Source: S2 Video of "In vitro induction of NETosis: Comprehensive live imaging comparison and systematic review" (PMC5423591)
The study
The authors isolate neutrophils from the blood of healthy human donors, add different candidate inducers of neutrophil extracellular trap (NET) formation under one standard set of conditions, and follow the cells by live confocal imaging.

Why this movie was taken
It shows neutrophils given the calcium ionophore ionomycin (3 or 5 µg/ml were used; which one is not stated), to compare with a companion movie of cells given PMA. Blue is Hoechst, which stains DNA, including in cells with an intact membrane. Red is propidium iodide (PI), which stains DNA only once the cell membrane no longer keeps it out; the authors label it extracellular DNA. Single panel, 20x lens, one field. The clock runs from 00:00 to 04:15, read as hours:minutes from the stated 15 min interval (18 frames); the text describes 3 h of imaging. Whether 00:00 is just before or just after addition is not stated. Scale bar 10 µm.

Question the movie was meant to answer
How do the two DNA stains and the shape and size of the nuclei change over time after ionomycin, if at all?

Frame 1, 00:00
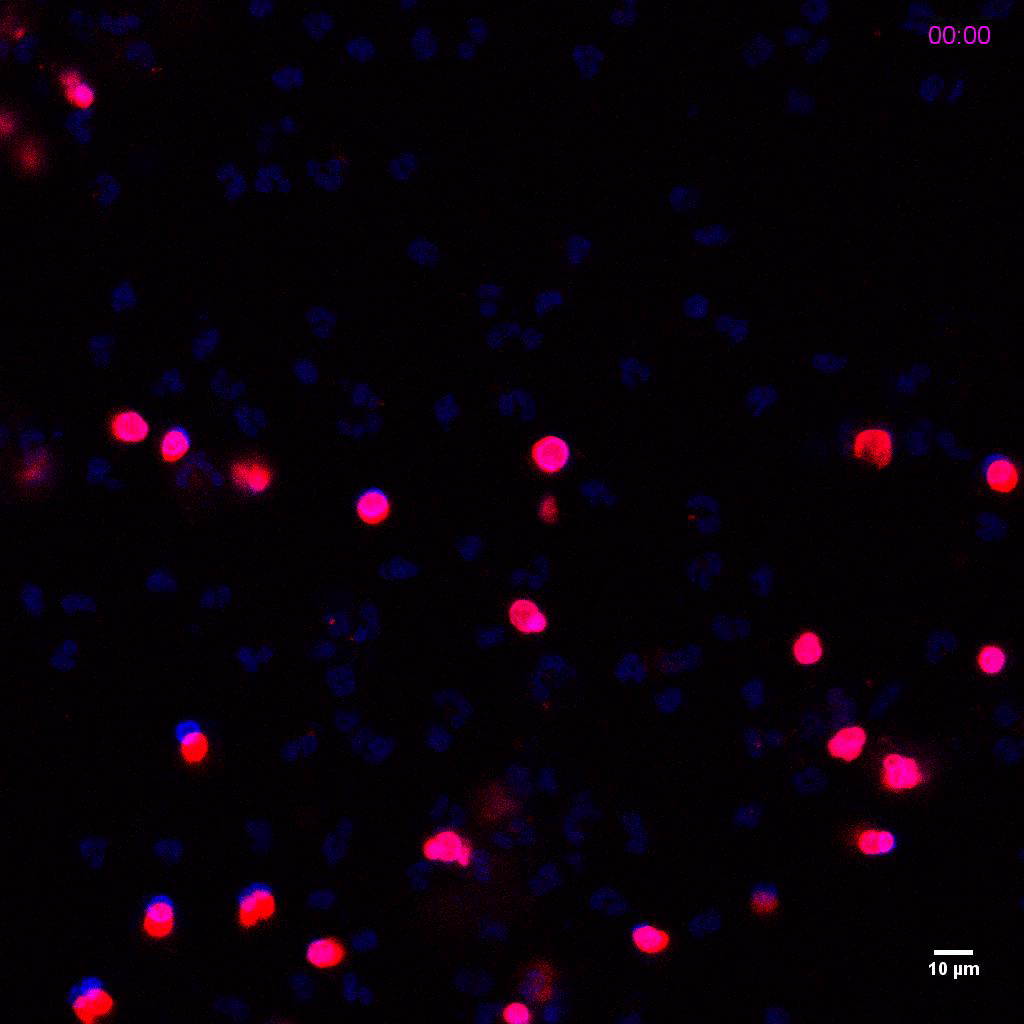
These are human blood neutrophils, short-lived phagocytes whose chromatin is normally packed tightly into a nucleus of several linked lobes. In NETosis, that chromatin decondenses, the lobes merge, and DNA eventually escapes through a ruptured plasma membrane. Ionomycin carries Ca²⁺ into the cell. In other work, this activates PAD4, which citrullinates histones and loosens their grip on DNA, with less dependence on NADPH oxidase than the PMA route. The movie asks whether the nuclei round up and swell, and when membranes start admitting PI.

At 00:00 most cells are intact and look unstimulated: roughly a hundred or more nuclei carry only dim Hoechst, and many are still bilobed, horseshoe-shaped or segmented. A minority, about two dozen, already stain strongly with PI, so their membranes have failed. Their DNA is mostly compact and rounded, with a few still lumpy, and none has spread into a cloud or strands. They probably died during isolation or handling, although very early ionomycin damage is possible because the time of addition is unknown. In several, the Hoechst and PI signals are offset, probably because loosely attached cells shifted between channel scans, so this is not evidence of DNA leaving the nucleus. The few faint PI hazes could be out-of-focus dead cells or a little free DNA.

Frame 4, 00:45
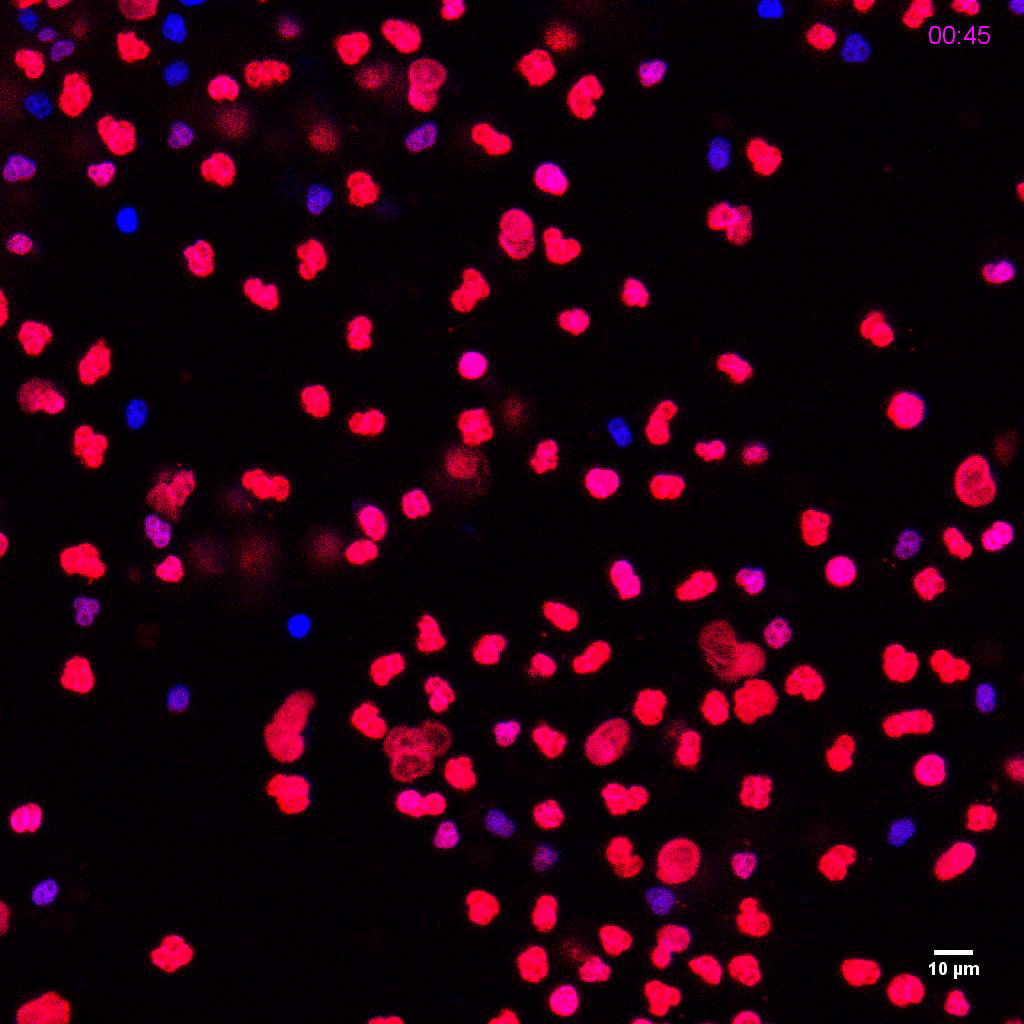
Ionomycin-treated neutrophils are losing their membrane barrier almost together, and in most cells this happens before the chromatin opens. At 00:15 most nuclei still exclude PI, but they have drawn into slightly more compact shapes with less distinct lobes. Their Hoechst signal has more than doubled while their area has fallen only about a tenth, so continuing dye uptake probably explains most of the brightening and tighter packing only a little. PI entry then spreads quickly: about one nucleus in six stains at 00:15, six in ten at 00:30 and nine in ten by 00:45. Intermediate staining suggests that each membrane becomes leaky over minutes, probably through Ca²⁺ overload.

Most PI-positive nuclei still have lumpy or bilobed outlines. A few that admitted PI early swell into large, dim bodies, some with brighter rims, so here decondensation continues after permeabilization. PAD4-driven histone citrullination could explain this, as could osmotic swelling in dying cells. The PI-stained DNA remains nucleus-shaped, without strands, so PI reports leaky cells here rather than released NETs.

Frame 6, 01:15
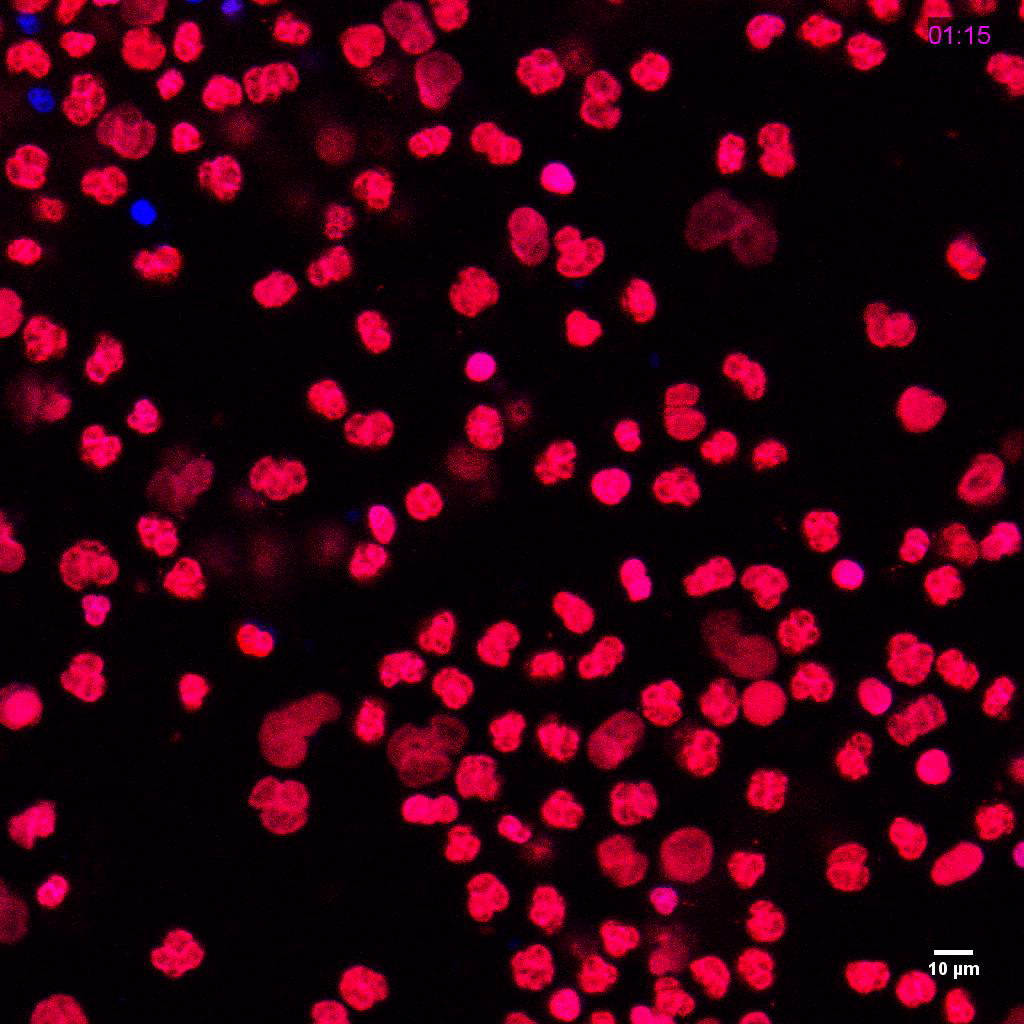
The neutrophils have now almost all lost their membrane barrier, and their chromatin is loosening quickly inside leaky cells. Only a few nuclei still exclude PI. One compact nucleus that excluded it at 00:45 stained partially at 01:00 and strongly by 01:15, so the late cells follow the same path. Hoechst fades as PI enters, probably through dye competition or energy transfer rather than DNA loss.

A typical nucleus has gained about half again in area since 00:45, widening from about 8.5 to 10.5 µm, the fastest swelling so far. Most keep their lobes, but dark gaps now break up their PI staining, as if packed chromatin were separating into clumps. Total PI per nucleus seems to rise too, so loosened DNA may bind more dye, although clipping of the brightest staining at 00:45 exaggerates this. A minority go further: one lobed nucleus turned into a large, dim, still bilobed body between 00:45 and 01:00, and others lose their bright rims and become more uniform. PAD4 citrullination, proteolysis or osmotic swelling could each contribute. Several smooth, compact nuclei barely change, perhaps cells dead beforehand. No DNA strands are visible.

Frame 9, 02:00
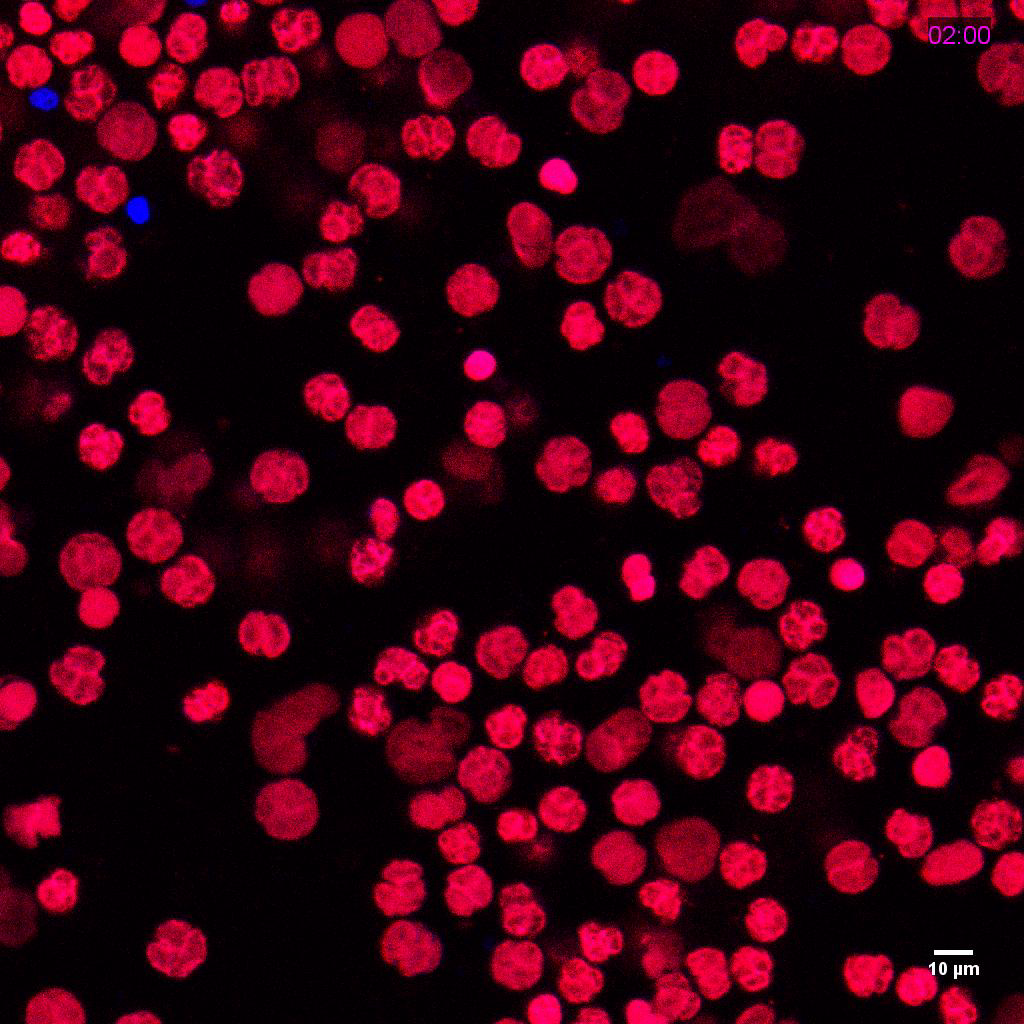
The neutrophil nuclei keep swelling and now lose their lobes across much of the population, well after their membranes began admitting PI. In one isolated cell, the separate lobes of 01:15 become a rounded body with faint clefts by 01:30 and a nearly smooth disc about 16 µm across by 01:45, which then holds its size. A typical nucleus gains about a third in area, reaching about 12 µm, and only a few come near doubling. Many still show dark seams, suggesting that lobes expand against each other before their boundaries disappear.

PI dims only slightly as nuclei enlarge, and the total per nucleus still rises, so dilution of DNA is probably offset by loosened chromatin binding more dye or filling more of the optical section. Histone citrullination, proteolysis or osmotic swelling could drive the expansion. The rounded, sharp edges suggest that DNA remains confined, probably by the nuclear envelope or cell remnants, and no strands appear.

Progress is uneven: some nuclei remain lobed and clumpy, several compact ones barely change, and the early giant ones fade as they widen. Two small nuclei, and a third at the field edge, still exclude PI, possibly resistant neutrophils or another leukocyte type.

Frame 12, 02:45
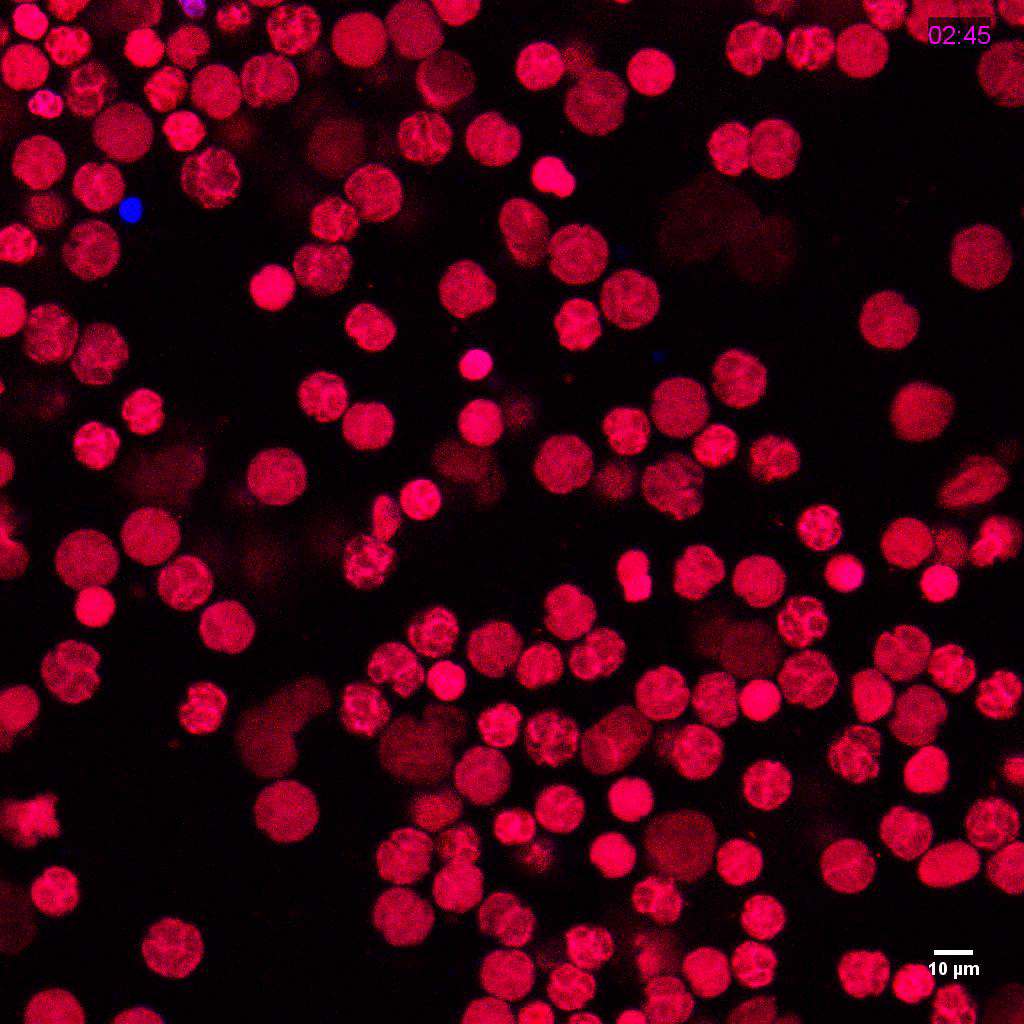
The neutrophil chromatin is still decondensing inside leaky cells, but a few nuclei now go into reverse. In one isolated cell, two lobes separated by a clear cleft fuse into an almost smooth disc, mostly between 02:15 and 02:30, and many other nuclei round up and lose their dark seams. Meanwhile several already smooth, swollen nuclei shrink and stain more brightly with PI; two go from about 13.5 to 12 µm while keeping most of their total PI, so the same DNA is packed into less volume. That could be chromatin recoiling after an envelope gives way and osmotic pressure falls, or compaction by ions, but the movie cannot say which.

One early bilobed giant is instead letting its DNA spread. It widens from about 460 to 660 µm² as it dims and its outline softens, yet keeps about nine-tenths of its PI, so spreading explains most of the fading and DNA loss or focus drift little. It now covers far more than one neutrophil normally does, so this is probably slow release of DNA beyond the original cell. No strands appear.

Two of the nuclei that still excluded PI at 02:00, one at the field edge, begin admitting it by 02:30 and are clearly stained by 02:45, so they were delayed rather than fully resistant. One still excludes PI.

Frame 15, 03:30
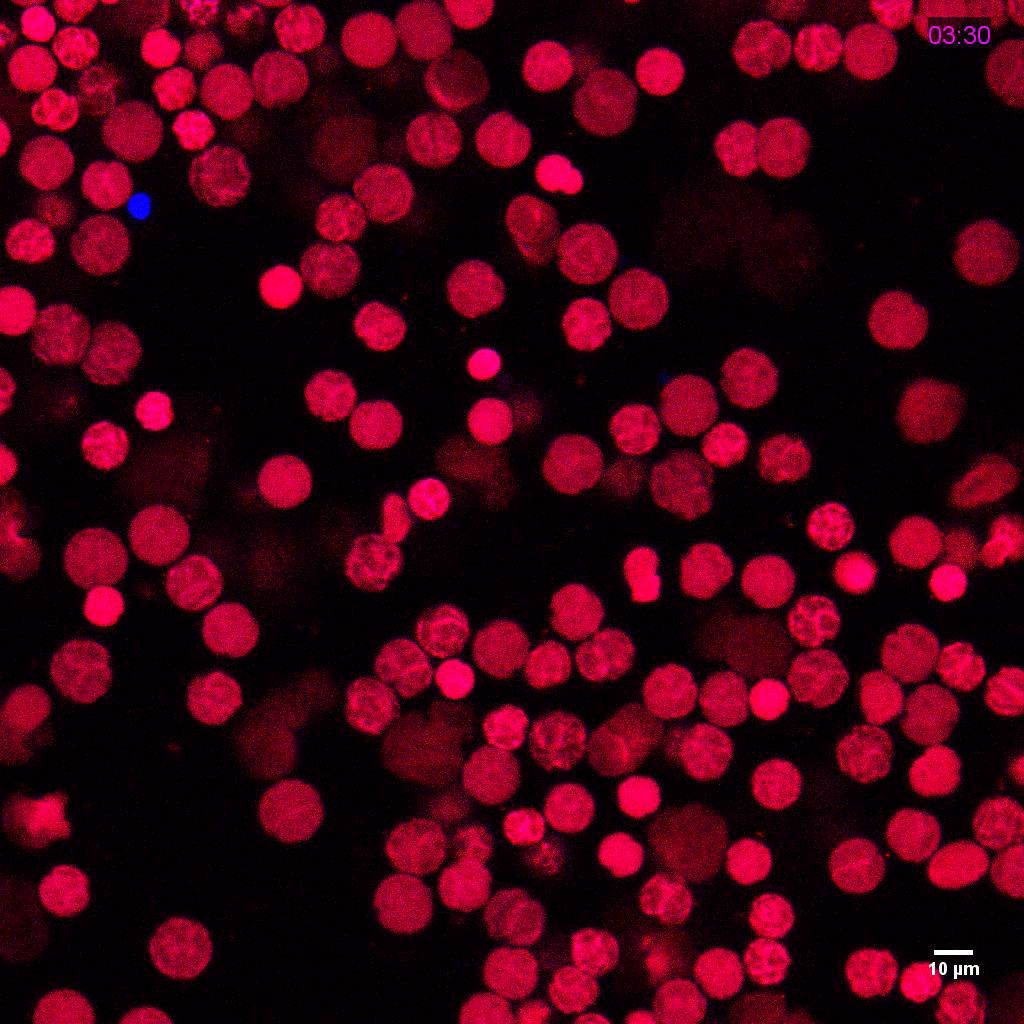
The leaky neutrophils are now changing more slowly, and the main process is lagging nuclei catching up: a typical nucleus gains only a few percent in area. Several that were clumpy or cleft at 02:45 round up and lose most of their seams, while the already smooth discs mostly hold their size. The small lobed nucleus that began admitting PI only at 02:30 loses its remaining Hoechst and widens from about 8-9 to 12 µm, so permeabilization followed by loosening still occurs this late. Because the cells have lost their barrier, this is probably lingering enzyme action (PAD4, proteases) plus passive chromatin swelling rather than an active cell programme.

The reversal also continues in a few nuclei: one smooth disc shrinks slightly and brightens, and another nucleus tightens from about 11 to 10 µm and brightens. The bilobed giant keeps dispersing, from about 660 to 860 µm², and loses only about an eighth of its PI, so its near-disappearance is mainly DNA thinning out over a wider area, with some loss or spread out of the focal plane. There are still no convincing strands. One small nucleus still excludes PI, and the bright compact ones barely change.

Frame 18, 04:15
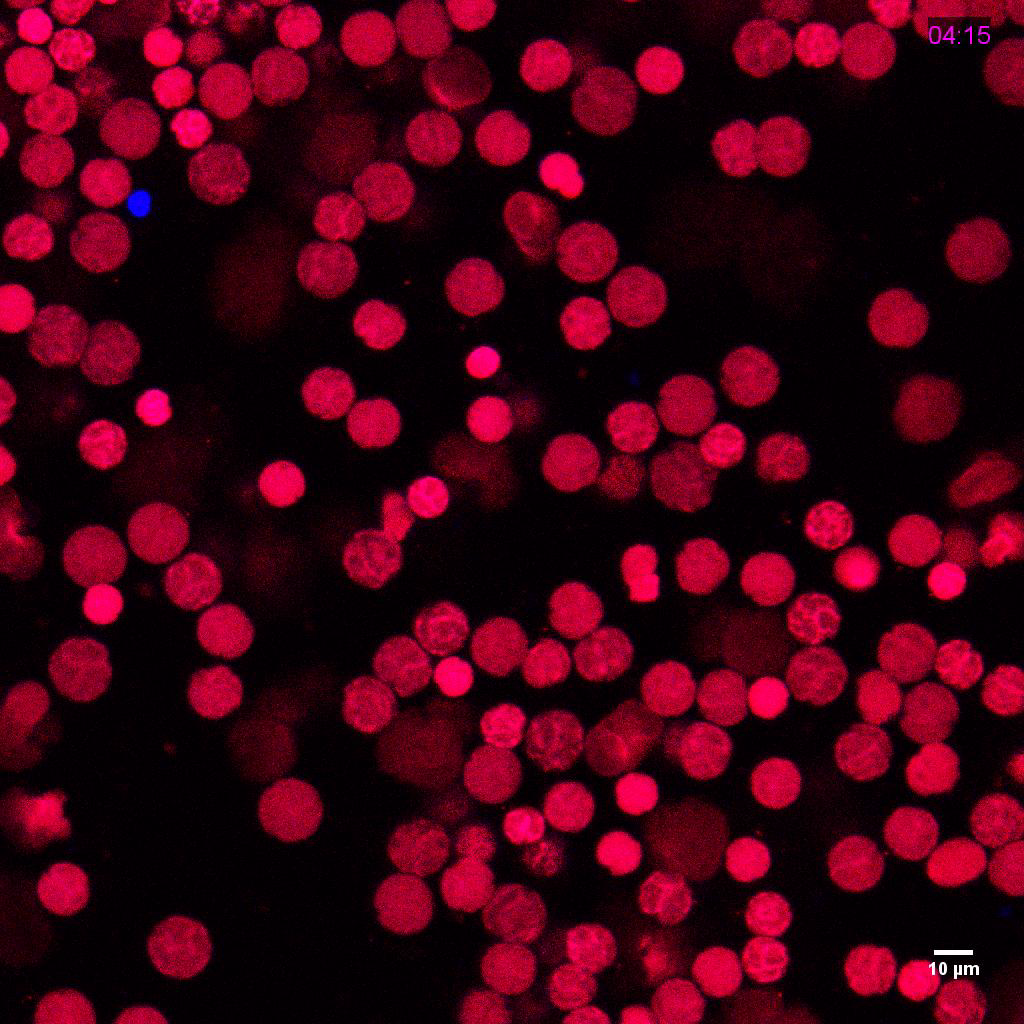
The neutrophil nuclei have mostly settled, but one appears to lose its containment abruptly. A smooth, strongly PI-positive nucleus, which had swollen to about 13.5 µm by 02:00, contracted to about 12 µm by 02:45 and then stayed stable through 04:00, is gone by 04:15, leaving a dim, soft-edged PI cloud roughly 20 by 30 µm in its place. The cloud carries about as much total PI as the nucleus did, so sudden spreading of its DNA after a remaining barrier gave way fits better than the nucleus lifting out of focus, though a single frame cannot settle it. No strands extend from it. The bilobed giant meanwhile keeps thinning into a faint cloud approaching 1,000 µm², so DNA appears to disperse in both abrupt and slow ways.

Elsewhere, a few laggards still swell or lose seams, while one smooth disc contracts from about 14 to 12 µm and brightens through 04:15. Clumpy nuclei persist, and the small PI-excluding nucleus remains intact.

Over the whole movie, ionomycin-treated nuclei mostly become PI-positive first, then swell and lose their lobes unevenly, usually remaining compact bodies. PI therefore mainly reports permeabilized cells here, with DNA spreading beyond the cell in only a few.

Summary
Human neutrophils normally keep their chromatin packed in linked lobes behind an intact plasma membrane. Ionomycin admits Ca²⁺, which in other work hyperactivates PAD enzymes and loosens histones (PMC5095114); neither Ca²⁺ nor PAD activity is visible here. At 00:00 most nuclei were lobed and excluded PI, while about two dozen cells had already lost their barrier. Nuclei became slightly more compact by 00:15, then PI-positive nuclei rose from about one in six to six in ten by 00:30, nine in ten by 00:45 and nearly all by 01:15. Hoechst dimmed as PI entered, probably through dye competition or energy transfer.

Chromatin opened mainly afterwards. Typical nuclei widened from about 8.5 µm (00:45) to 10.5 (01:15), 12 (02:00) and 13 (02:45), then nearly stopped. Clumps separated by 01:15, and lobes merged into rounded bodies from 01:30, with laggards until about 03:30. A few early nuclei became giant, dim bodies; one spread steadily into a faint cloud while keeping most of its PI. From about 02:00 some smooth discs contracted and brightened, and by 04:15 one of these had been replaced by a diffuse PI cloud. One small nucleus still excluded PI at the end.

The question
After ionomycin, PI replaces Hoechst as the dominant nuclear signal, mostly between 00:15 and 00:45. Nuclei briefly compact, then enlarge, fastest between 00:45 and 02:00, and lose their lobes and round up, mostly between 01:15 and 03:30. PI intensity falls modestly as they swell, although some later shrink and brighten. By 04:15 most are rounded, some still clumpy.

The movie answers clearly for stain order and nuclear shape, but only partly for NET formation. In most cells PI stays nucleus-shaped, without convincing strands, so it shows permeabilized cells rather than proven extracellular DNA; only a few form clouds. In the companion PMA movie most nuclei still exclude PI at 01:30, yet a PI haze fills much of the space between cells by 03:00, whereas here that space stays dark. Dose, addition time and an untreated control are missing.

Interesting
1. One nucleus passed from lobed (01:15) to a 13.5 µm disc (02:00), a bright 12 µm body (02:45) and, after about 75 stable minutes, a cloud (04:15). About half a dozen of 101 tracked nuclei contracted, and the others did not burst. Contraction could mark a failing envelope, but the delay and the intact others make a link to release weak. Test with lamin B and membrane labels, z-stacks and faster imaging.

2. Swelling nearly stopped after 02:45, with half of nuclei about 12-15 µm wide, suggesting that a remaining boundary limits expansion. In other work, on PMA-treated cells, swelling chromatin is held briefly at the plasma membrane before it ruptures (PMC6138659); here that membrane is already leaky but may still confine. The plateau is clear, its cause is not. Test with membrane and actin labels, or by adding DNase after PI entry.

3. Most nuclei decondensed after permeabilization, so lingering enzymes or passive swelling may suffice. Some authors treat ionophore-driven death as distinct from NETosis (PMC5095114). The order is clear, the mechanism is not. Test with PAD4 or protease inhibitors, citrullinated-histone staining, and detergent-permeabilized, unstimulated neutrophils with and without Ca²⁺.

